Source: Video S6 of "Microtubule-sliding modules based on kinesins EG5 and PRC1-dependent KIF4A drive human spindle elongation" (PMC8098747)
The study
The authors deplete or inhibit spindle proteins in dividing human cells, singly and in combination, and test how anaphase spindle elongation, chromosome segregation and midzone microtubules respond.

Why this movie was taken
It belongs to the test of microtubule stability in the spindle midzone. Live RPE-1 cells express photoactivatable PA-GFP-α-tubulin; SiR-DNA (100 nM) stains the chromosomes. After anaphase onset, a 405-nm laser activated tubulin along a line perpendicular to the long spindle axis, between the separating chromatids. Three cells are stacked: control (top), PRC1 siRNA (middle; PRC1 crosslinks antiparallel microtubules) and KIF4A siRNA plus EG5 inhibition with STLC (bottom; both are kinesin motors). The caption gives tubulin as green and DNA as magenta, but in the frames the colours look swapped (chromosomes green, tubulin magenta); this is unsure. One central confocal plane, a frame every 0.8 s; printed clock 0 to 69 s. Scale bar 1 µm.

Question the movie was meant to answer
How do the activated tubulin signal in the midzone and the positions of the chromosomes change over time in each condition?

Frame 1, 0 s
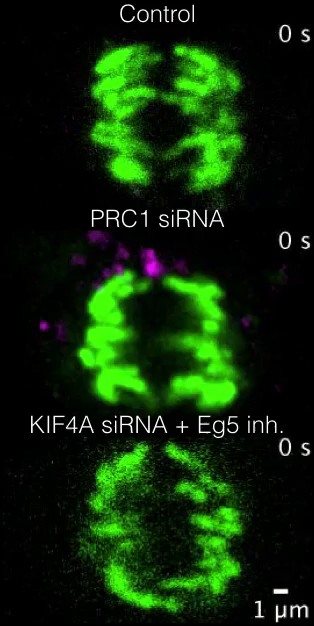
These are three RPE-1 cells in early anaphase. Cohesin has been cleaved, and kinetochore fibres are drawing the sister chromatids toward opposite poles. Between them lies the midzone, where bridging microtubules from the two half-spindles overlap antiparallel. PRC1 crosslinks these overlaps. In human cells, KIF4A, which PRC1 recruits, and EG5 are thought to slide the microtubules apart, elongating the spindle and helping to push the chromosome sets apart. KIF4A also restrains plus-end growth in the overlaps (PMC8500333). The experiment marks a stripe of midzone tubulin: how long it stays bright reports microtubule turnover, and whether it splits or spreads poleward reports sliding.

In each cell, the paired masses are chromosomes by their shape, so the displayed colours do appear swapped relative to the caption. The centres of the two sets are already roughly 6–7 µm apart. Their arms trail inward behind the leading centromeric regions, as expected when kinetochores are pulled first, and a few in the control nearly meet across the midzone. All three cells, including the two perturbed ones, have therefore begun segregating.

No tubulin stripe is visible between the chromatids, consistent with PA-GFP still being dark before activation; microtubules there are simply unseen. The tubulin-channel spots outside the chromosomes in the PRC1-depleted cell are probably autofluorescent vesicles or aggregates, not spindle.

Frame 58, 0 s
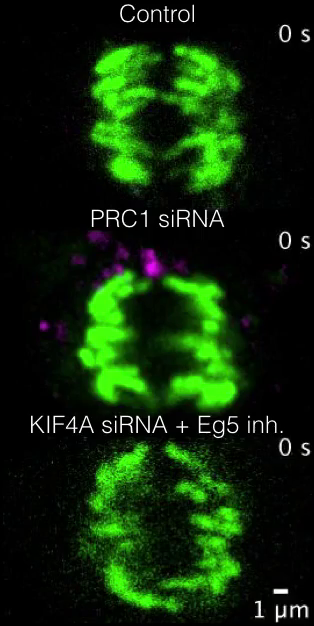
No biological time has passed: the clock still reads 0 s and all three cells are identical down to the fine speckle, so this is one held time point. The unchanged gap between sister chromatid sets therefore says nothing about a stalled anaphase in any condition, nor do the stationary tubulin-channel spots beside the PRC1-depleted spindle show that those structures are immobile.

The midzone still carries no activated tubulin stripe in any of the cells. This remains the pre-activation baseline, against which tubulin turnover, poleward spread of the mark and chromosome separation can be measured once the clock runs.

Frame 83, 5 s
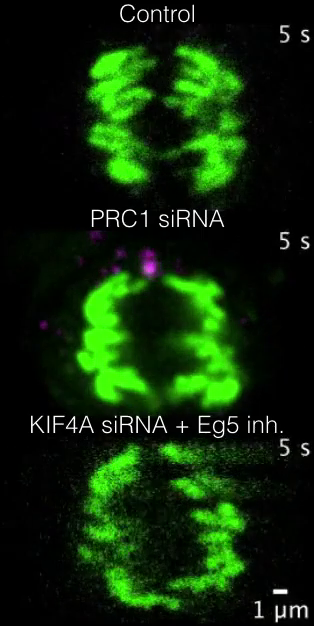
The chromosome sets keep moving poleward over these 5 s, parting by roughly 0.3–0.4 µm in each cell and most cleanly in the control. Their trailing arms respond too: one control pair that nearly met across the midzone now has a clear gap, while the thin chromatin link lower down is drawn fainter. Kinetochore pulling, with or without sliding of bridging microtubules, would unravel the arms this way; chromosome positions alone cannot separate the two forces.

The PRC1-depleted cell and the KIF4A-depleted, EG5-inhibited cell therefore do not visibly lag the control, although some chromosomes in the latter change focus. Five seconds is too short to rank their speeds.

No activated tubulin stripe is visible yet. The horizontal smear beside the double-perturbed cell's upper chromosomes is not chromatin; it is probably stray light from the activation laser as it begins its line at that side of the spindle. The main spot beside the PRC1-depleted spindle gains DNA-channel signal in the same frame, which fits the same light. The smaller spots there dim, as bleaching autofluorescent material would, though leaving the focal plane is also possible.

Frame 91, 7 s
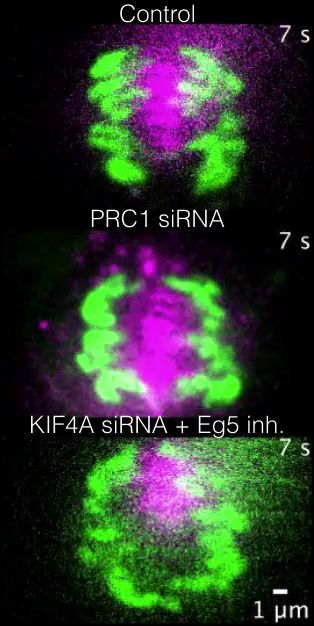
The 405-nm laser is now switching on PA-GFP-α-tubulin between the separating chromatids, so the tubulin in the midzone becomes visible for the first time. In all three cells the mark appears at one side of the spindle and advances several micrometres per second across its width. That is far faster than microtubule growth, so it follows the laser's path. It spans the spindle in the PRC1-depleted cell and most of it in the control, but only the first part in the KIF4A-depleted, EG5-inhibited cell; these differences reflect the laser's progress, not stability.

The bright stripe probably combines microtubules with free dimers, while the haze spreading beyond it, even over the chromatids, is probably activated dimers diffusing away. The chromosome sets barely move, so sliding cannot yet be judged. The control's thin chromatin link is no longer discernible, possibly through resolution or loss of focus.

The spots beside the PRC1-depleted spindle brighten again, so bleaching alone does not explain their earlier dimming; some may contain PA-GFP-tubulin.

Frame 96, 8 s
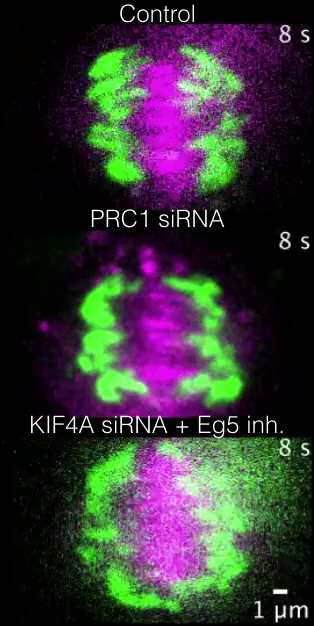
The activated tubulin in the PRC1-depleted midzone is already sorting into fast and slow pools. Within about a second the broad mark dims sharply, leaving thin bundles running pole to pole between the chromatids. This is faster than spindle microtubules usually turn over, but free dimers can diffuse a few micrometres in that time. The loss is therefore probably mostly dimers escaping, while the remaining bundles are tubulin held in polymer. Some bundling evidently survives PRC1 siRNA, whether through residual PRC1 or other crosslinkers. A larger soluble pool or short-lived microtubules could add to the drop.

The control and the KIF4A-depleted, EG5-inhibited cell are at an earlier stage: their mark has only now reached the far side of the spindle. Control bundles show as bands along the spindle axis; the double-perturbed midzone is still diffuse. Their greater brightness does not yet mean greater stability.

The chromosome sets do not measurably separate, and no mark has split, so sliding remains untested.

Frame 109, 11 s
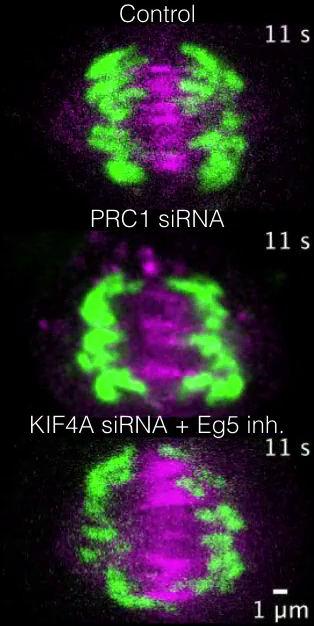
The control and the KIF4A-depleted, EG5-inhibited midzones now go through the sorting seen first after PRC1 depletion: the diffuse mark fades, leaving activated tubulin in bundles along the spindle axis. The control clears mostly by 9 s and the double-perturbed cell by about 10 s, probably as free dimers diffuse away and polymer retains the rest. Some of the earlier haze also appeared in the DNA channel of the double-perturbed cell and has now vanished, so activation or detector background, not only dimers, contributed to it.

The PRC1-depleted midzone fades further but more slowly, with a few faint bundles left, consistent with less or shorter-lived polymer. The double-perturbed cell keeps bright bundles flanking a dimmer centre; its sharp boundary may partly reflect uneven activation. Unequal labelling still prevents ranking stability.

No mark splits, and the chromosome sets barely separate, with at most a few tenths of a micrometre in the control. Sliding remains unresolved.

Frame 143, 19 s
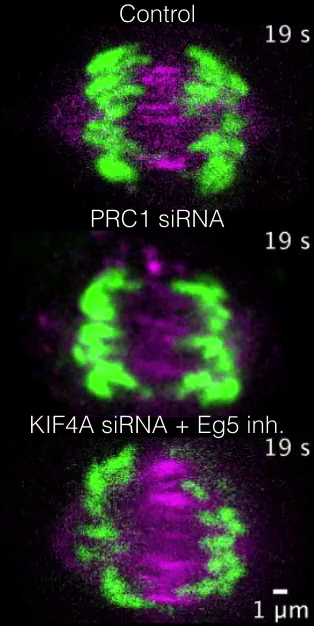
The PRC1-depleted midzone is now losing the tubulin that the bundles had retained after the free dimers dispersed. From 11 to about 20 s it drops to a little over half its brightness, against about two thirds in the control. Its central bundle thins into faint strands by 19 s, while the bundle near the trailing arms dims but remains distinct. The bright spot beside this spindle persists, so bleaching or a general loss of focus is an unlikely full explanation. Microtubules lacking PRC1 crosslinks probably depolymerise sooner and release their marked subunits, though individual bundles could also leave the confocal plane.

The control midzone dims too, but keeps narrow, distinct bundles, as expected if stable overlaps outlast more dynamic microtubules. The KIF4A-depleted, EG5-inhibited midzone keeps about 70% of its brightness, much like the control, so losing both motors does not visibly reproduce the PRC1 effect. Its brightest bundles start near the display ceiling, which hides some of their loss.

No mark splits. Control chromosomes separate by about 0.4 µm; the PRC1-depleted sets part by about half that while drifting together, and focus changes make the double-perturbed shift uncertain.

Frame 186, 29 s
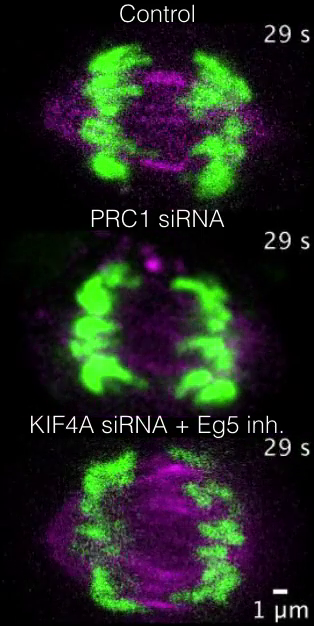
Midzone microtubules are now giving up marked tubulin in all three cells, but unevenly. In the control, the inner bundles dim to faint strands by 29 s while the two outermost stay bright. The lower one becomes thinner and its mark lengthens along the axis, from roughly 2.1 to 2.6 µm, and the upper one lengthens similarly. Antiparallel sliding would stretch a mark this way, but so could a bundle tilting into focus, and no mark has split.

The PRC1-depleted midzone falls to about a third of its 11 s brightness. One thin strand near the trailing arms stays traceable across the gap until about 27 s, leaving mostly haze by 29 s. The neighbouring bright spot persists, strengthening the case that bundles without enough PRC1 turn over quickly.

The KIF4A-depleted, EG5-inhibited bundles now dim clearly, to about half, as in the control, and soften into fainter arcs along the axis. Chromosomes coming into view there suggest tilt or focus drift, which may contribute.

Signal behind the chromosomes strengthens somewhat toward the poles of the control and double-perturbed cells, probably as freed dimers reincorporate into polar microtubules. Control chromatids separate by about 0.4 µm and the PRC1-depleted sets by about 0.2 µm; the double-perturbed shift is unclear.

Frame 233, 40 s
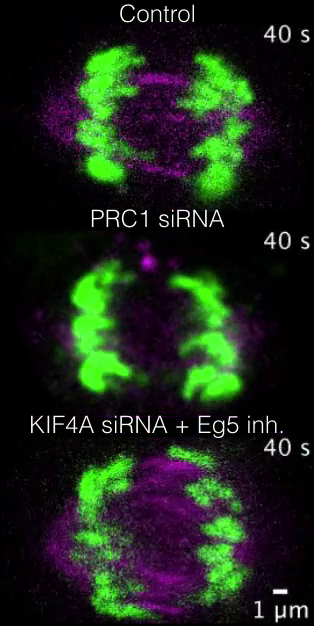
The PRC1-depleted midzone has now lost nearly all its marked tubulin, while the other two keep recognisable bundles. That fits PRC1 crosslinking protecting overlap microtubules from depolymerisation, but the spot beside this spindle also dims somewhat, so bleaching or focus may contribute to this late loss.

In the control, both outer marks stretch along the spindle axis as they fade, the upper from roughly 2.7 to 3.4 µm and the lower from about 2.6 to 3.2 µm. From about 37 s the lower mark also begins to dim at its centre, leaving two brighter ends just under 2 µm apart. Sliding of antiparallel microtubules would draw the mark toward both poles in this way; tilt could lengthen a bundle too, but explains a fading centre less well. A thin central bundle is distinct around 36–38 s and varies between scans, probably by moving through the focal plane.

The KIF4A-depleted, EG5-inhibited bundles fade gradually but persist as broad arcs, and their profiles keep a single brightness peak. Control chromosomes separate by about 0.4 µm, the PRC1-depleted sets by about half that, and the double-perturbed sets by roughly the control distance, though changing focus makes this last value less certain.

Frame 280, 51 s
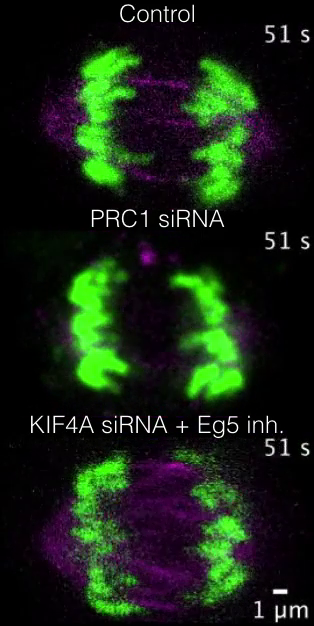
The control midzone now slides apart visibly: the mark on each of its two outermost bundles separates into two. In the lower bundle, two bright segments flank a centre that has almost lost its marked tubulin by 46–51 s, with about 2.5 µm between them. The upper bundle follows, still joined by a dim strand. Antiparallel microtubules carrying their marked lattice toward opposite poles would produce this, while unmarked tubulin fills the middle. Faster turnover or poorer focus at the centre could deepen the dip, but would not readily move both marks' halves outward together. A fine central bundle is distinct again at 42 s and 51 s, so some inner overlaps still hold marked polymer and probably move in and out of focus.

The KIF4A-depleted, EG5-inhibited cell retains broad arcs, brightest at its upper edge, that dim gradually without splitting. That bundle's mark stays a single peak, as expected if sliding is weak without these motors, whereas its persistence does not resemble loss of PRC1. The gap between the PRC1-depleted chromatids is nearly dark, so that mark is too exhausted to show turnover or sliding.

Chromosome sets part by about 0.4 µm in the control and double-perturbed cells and about half that after PRC1 depletion. The double-perturbed sets thus still segregate, perhaps by kinetochore-fibre shortening, although an upper chromosome fading from focus adds uncertainty.

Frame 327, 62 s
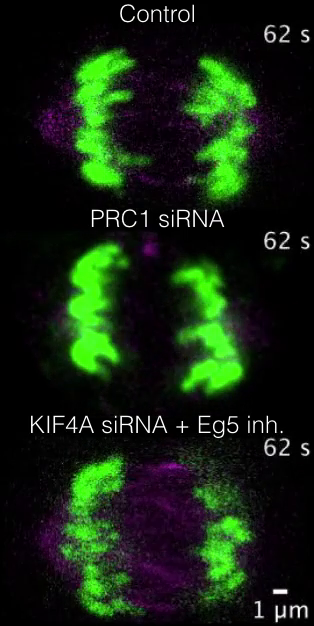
The last marked polymer in the control midzone is fading after its marks have slid apart, while the KIF4A-depleted, EG5-inhibited cell still holds more. The lower control mark remains two separate segments through about 57 s, with a dark centre between them; the segments then fade unequally and the one still bright is a short remnant by 61 s. The upper mark also loses its centre and keeps mainly a short segment near one chromosome set. Only faint traces remain on the inner bundles. The widening gap in both outer marks continues to fit antiparallel sliding, although so little signal is left that turnover and focus now shape what each bundle shows.

The double-perturbed arcs persist, with the upper one concentrated into a short bright segment that does not split. Microtubules there still hold marked tubulin and slide little, if at all, although the brighter start forbids ranking stability from what remains visible. The PRC1-depleted midzone stays essentially empty.

Tubulin signal near the poles also weakens, in the control and double-perturbed cells, so bleaching may now contribute to the loss everywhere.

Chromosome sets in the control and double-perturbed cell part by perhaps 0.4 µm; focus changes blur the latter. The PRC1-depleted sets mostly shift sideways, one more than the other, suggesting slight spindle rotation rather than elongation.

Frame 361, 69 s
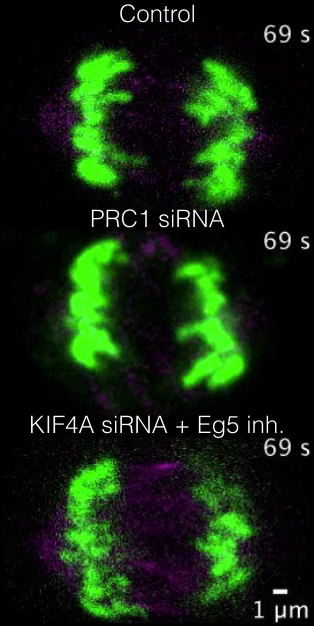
Turnover has nearly emptied the control midzone of marked tubulin, while the KIF4A-depleted, EG5-inhibited cell still holds some. The control's inner traces come and go until about 67 s, and the remnants of its split outer marks fade into speckle by 69 s. Depolymerisation, bleaching and focus could all contribute. The double-perturbed cell keeps its short upper segment and faint arcs lower down, partly because its mark began brighter.

In the PRC1-depleted cell, patches of tubulin-channel signal appear between 68 and 69 s, around the persistent spot and beyond the far side of the spindle. Microtubules could not rebuild over several micrometres in one second. With faint DNA-channel background rising too, a focus or display change is more likely than recovery of bundles.

The chromosome sets move only 0.1–0.3 µm further apart in these last seconds. The movie therefore ends supporting PRC1's role in stabilising midzone microtubules, which loss of KIF4A and EG5 activity does not mimic. The control marks split before they faded and the upper double-perturbed mark stayed whole, which fits these motors driving sliding, though with only one cell of each kind.

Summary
In anaphase, kinetochore fibres pull sister chromatids poleward while antiparallel midzone bundles, crosslinked by PRC1, link the half-spindles. At 0 s all three cells have already begun segregating. From about 6 to 8 s the laser marks midzone tubulin, and the diffuse mark clears within seconds, by about 8 s after PRC1 depletion, 9 s in the control and 10 s in the double-perturbed cell. This was probably free dimers diffusing away, leaving tubulin held in bundles. The PRC1-depleted bundles thin to faint strands by 19 s, the last traceable until about 27 s, and are nearly gone by 40 s. Control bundles stay distinct, and from about 37 s the marks on the two outermost bundles separate into two: the lower is clearly double by 46–51 s, about 2.5 µm apart, and the upper by about 53 s. They are almost lost by 69 s. The KIF4A-depleted, EG5-inhibited cell keeps broad arcs at 40 s and a short, unsplit segment at 69 s.

From 0 to 69 s the chromosome sets part by roughly 2.9 µm in the control, 1.6–1.9 µm after PRC1 depletion, and 2.5–3.2 µm in the double-perturbed cell, where changing focus widens the range.

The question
Largely answered for these cells. From 11 s, midzone signal halves in about 11 s without PRC1, and in about 18 s in both the control and the double-perturbed cell. The longer visibility of the double-perturbed mark therefore owes much to its brighter start, although its late decline is also somewhat slower. This supports PRC1 stabilising midzone microtubules, and loss of the two motors does not mimic its absence. These times are not corrected for bleaching, and the brightest double-perturbed bundles begin near the display ceiling, so they are not microtubule half-lives. Control marks lengthen and split, their halves parting at very roughly 2.5–3 µm per minute, which is good evidence of antiparallel sliding. The bright upper mark in the double-perturbed cell never splits, which fits reduced sliding without KIF4A and EG5 activity. The companion Video S7 shows the same contrast. The PRC1-depleted mark fades too early here to judge. Chromosome sets separate in all three cells, least after PRC1 depletion, but one cell per condition in a single plane makes that ranking weak.

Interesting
1. The double-perturbed chromosome sets part about as far as the control's, though the upper midzone mark does not split (40–69 s). Kinetochore-fibre shortening may carry segregation when sliding is weak. Moderate confidence in the contrast, low in its cause, because the poles are unlabelled. Test: label centrosomes and kinetochores in the same cells and separate pole–pole from kinetochore–pole movement.

2. Tubulin signal builds behind the chromosomes by 19 s in the control and double-perturbed cell, and later becomes stronger at one pole. Freed dimers may be recycled into polar microtubules, and the asymmetry could be spindle tilt. Moderate confidence in the signal, low in its cause. Test: activate cytoplasmic tubulin alone, image both poles in 3D, and block polymerisation acutely.

3. After PRC1 siRNA, a few bundles retain marked tubulin briefly (8–27 s). Residual PRC1, other crosslinkers or kinetochore fibres crossing the mark could explain them. Moderate confidence that they are polymer. Test: acute PRC1 degradation with quantified depletion, plus electron tomography to determine polarity and overlap.

